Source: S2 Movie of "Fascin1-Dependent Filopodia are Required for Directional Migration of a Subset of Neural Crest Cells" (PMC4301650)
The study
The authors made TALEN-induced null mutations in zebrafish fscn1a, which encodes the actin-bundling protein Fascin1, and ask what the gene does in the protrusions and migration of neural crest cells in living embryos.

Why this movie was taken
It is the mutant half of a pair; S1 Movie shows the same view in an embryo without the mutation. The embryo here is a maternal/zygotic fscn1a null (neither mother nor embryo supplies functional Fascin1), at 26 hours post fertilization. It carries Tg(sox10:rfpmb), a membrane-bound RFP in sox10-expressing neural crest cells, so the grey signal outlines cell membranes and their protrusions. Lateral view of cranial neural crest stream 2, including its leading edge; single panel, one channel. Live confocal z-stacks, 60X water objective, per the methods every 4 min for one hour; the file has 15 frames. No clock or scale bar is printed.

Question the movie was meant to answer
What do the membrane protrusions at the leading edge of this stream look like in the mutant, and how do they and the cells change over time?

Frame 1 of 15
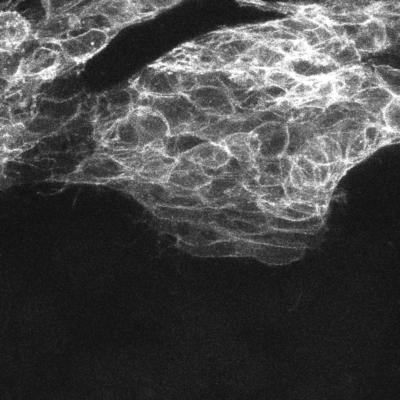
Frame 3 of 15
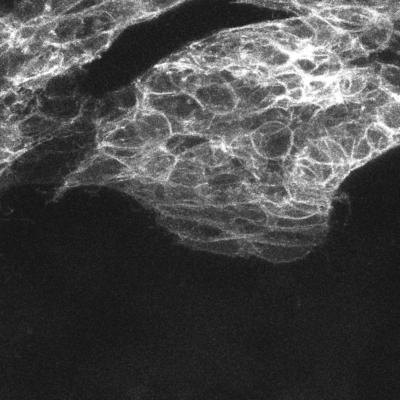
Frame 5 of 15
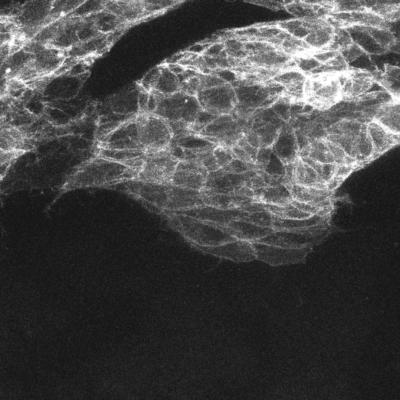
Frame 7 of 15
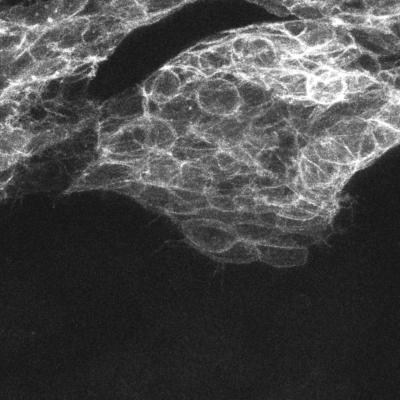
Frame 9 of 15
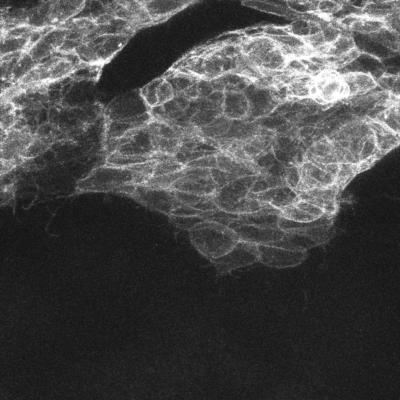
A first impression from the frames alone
Protrusions without Fascin1 depend on position: flanks keep them, the lobe tip mostly lacks them. Seen: the opposite flank carries fine projections in nearly every frame, and the corner loses and regrows a long process. The flattened tip cells stay mostly smooth, apart from a brief point and fringe around frames 8-9 and faint short projections later. The earlier comparison with S1 found filopodia along the whole control edge, tip included. Inference: the need for Fascin1 may vary with position. Flank cells may have another bundler, a formin/Ena-VASP route or a local matrix or guidance cue that tip cells lack. Alternatively, tip cells lie flat and under tension along the edge, which may suppress filopodia when bundling is weak. A uniform loss of filopodia would not predict this pattern.

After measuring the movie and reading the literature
One mutant's lobe tip keeps fewest filopodia
In the one zebrafish embryo without Fascin1 that can be measured, thin protrusions were sparser on the tip of the neural crest lobe than on its two sides in 15 of 15 frames, but other mutant pictures in the paper show no consistent position and the cause is untested.

The test this claim needs most, scoring filopodia by position in several mutant embryos, cannot be run here: one high-magnification mutant movie exists. What follows is one mutant against one control.

Neural crest cells at a stream's front normally bristle with filopodia, and without Fascin1 they have fewer and shorter ones. The first reader saw that in this mutant the remaining ones are not spread evenly. That is correct. Just outside the edge, the lobe tip had 0.60 protrusion peaks per 100 px, against 1.88 on its left and 2.53 on its right, and was sparser than its sides in 15 of 15 frames. Changing the threshold or the tip definition did not reverse this in any of nine settings. In the control the tip was sparser in 7 of 15 frames.

Several measurements weaken it. Linked over time, the peaks reduce to about 8 events at the tip, 9 left and 11 right, less than a two-fold or about two-fold gap once edge length is allowed for. Part of the frame-count gap is longer or recurring side signal. Further out (12 px) the tip was sparser than its sides in 11 of 15 frames in mutant and control alike, and a control dimmed to mutant quality shows a dip relative to its left side. A shift test ties the tip with three other positions for lowest of 30. Moderate and bright synthetic filopodia were found as readily at the tip as elsewhere, but faint ones were missed everywhere, slightly more at the tip. A faint detached process lies ahead of the tip in 13 of 15 frames, its owner unknown. The tip also projected from its left corner in frames 5-9, and the concave arc beside the lobe is nearly bare, so sides do not uniformly keep filopodia.

Whether the need for Fascin1 varies with position cannot be told. The paper's mutant stills place residual filopodia at a lobe tip and on flat leading cells (Fig. 6A), at a corner, and mid-edge after cxcl12b (Fig. 8B). Wild-type embryos given Latrunculin B also keep a corner remnant (S10 Fig). Fascin paralogs are not upregulated (S5 Fig); other bundlers are untested. The paper reports residual filopodia but pools them. Fascin-null mouse vessels likewise lose filopodia only partly.

The simplest account is sparse residual filopodia clustered by cell, with two or three quiet cells at this tip. Flattening along the edge comes second. The authors' six mutant time-lapses, scored blind by position with brightness recorded, would settle it.

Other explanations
1. Flattening or tension along the edge suppresses filopodia when bundling is weak (about 20%). For: tip cells lie flat along the edge; the smooth concave arc fits; the paper calls mutant cells flatter. Against: flat leading cells in Fig. 6A carry filopodia; curvature work puts cables at concave, not convex, edges. Untested: no actin or tension signal.
2. Imaging: faint or out-of-plane tip processes missed (about 10%). For: background 20 px out is highest below the tip (30.2 vs 27.2-28.8), faint synthetic filopodia are recovered worst there, a detached process lies ahead; dimmed control loses most tip peaks (4.89 to 1.01 at x0.35) and shows a 12 px dip against its left side. Against: good recovery of moderate and bright synthetic filopodia; dimming alone does not give the two-sided 5 px dip. Depth cannot be tested.
3. A real positional need for Fascin1, through another bundler, a formin route or a local cue (about 5%). For: the two-sided 5 px dip is in the mutant and not the control. Against: positions vary among mutant stills; fascin paralogs are not upregulated by RT-PCR in mutants, which leaves non-fascin bundlers untested.

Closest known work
PMC4301650 (source, opened) is nearest: same mutant and stage; general reduction with residual filopodia, pooled. Left as new: only a position count in this one embryo.
PMC3828765 (opened): fascin-1 null mouse vessels keep some filopodia; fewer per tip cell and nearly 40% fewer per vessel length. Same partial loss; different tissue, no sparing by position reported in the passages read.
PMC10482382 (passages opened): epithelial sheets crawl at convex edges and form cables at concave ones; fits the bare arc, not the bare convex tip.
PMC4397908 (abstract only): a Cxcl12a gradient sets filopodia distribution in zebrafish germ cells; single cells, no Fascin1 null.
Six searches returned no paper on position-dependent Fascin1 need in crest streams.

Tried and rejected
Detection artefact as sole cause: not supported for moderate or bright filopodia, open for faint ones. Arbitrary region borders: rejected, 9 of 9 settings agree. Innate tip poverty: not seen at 5 px in the control, not excluded at 12 px. A repeat in S4: not resolved. A fixed tip-versus-flank rule: contradicted by Fig. 6A and the Fig. 8B cxcl12b panel. Fascin paralog upregulation: against, by S5 Fig. My earlier draft said 12 of 15 frames for the detached process and equal recovery at all amplitudes; both are corrected.

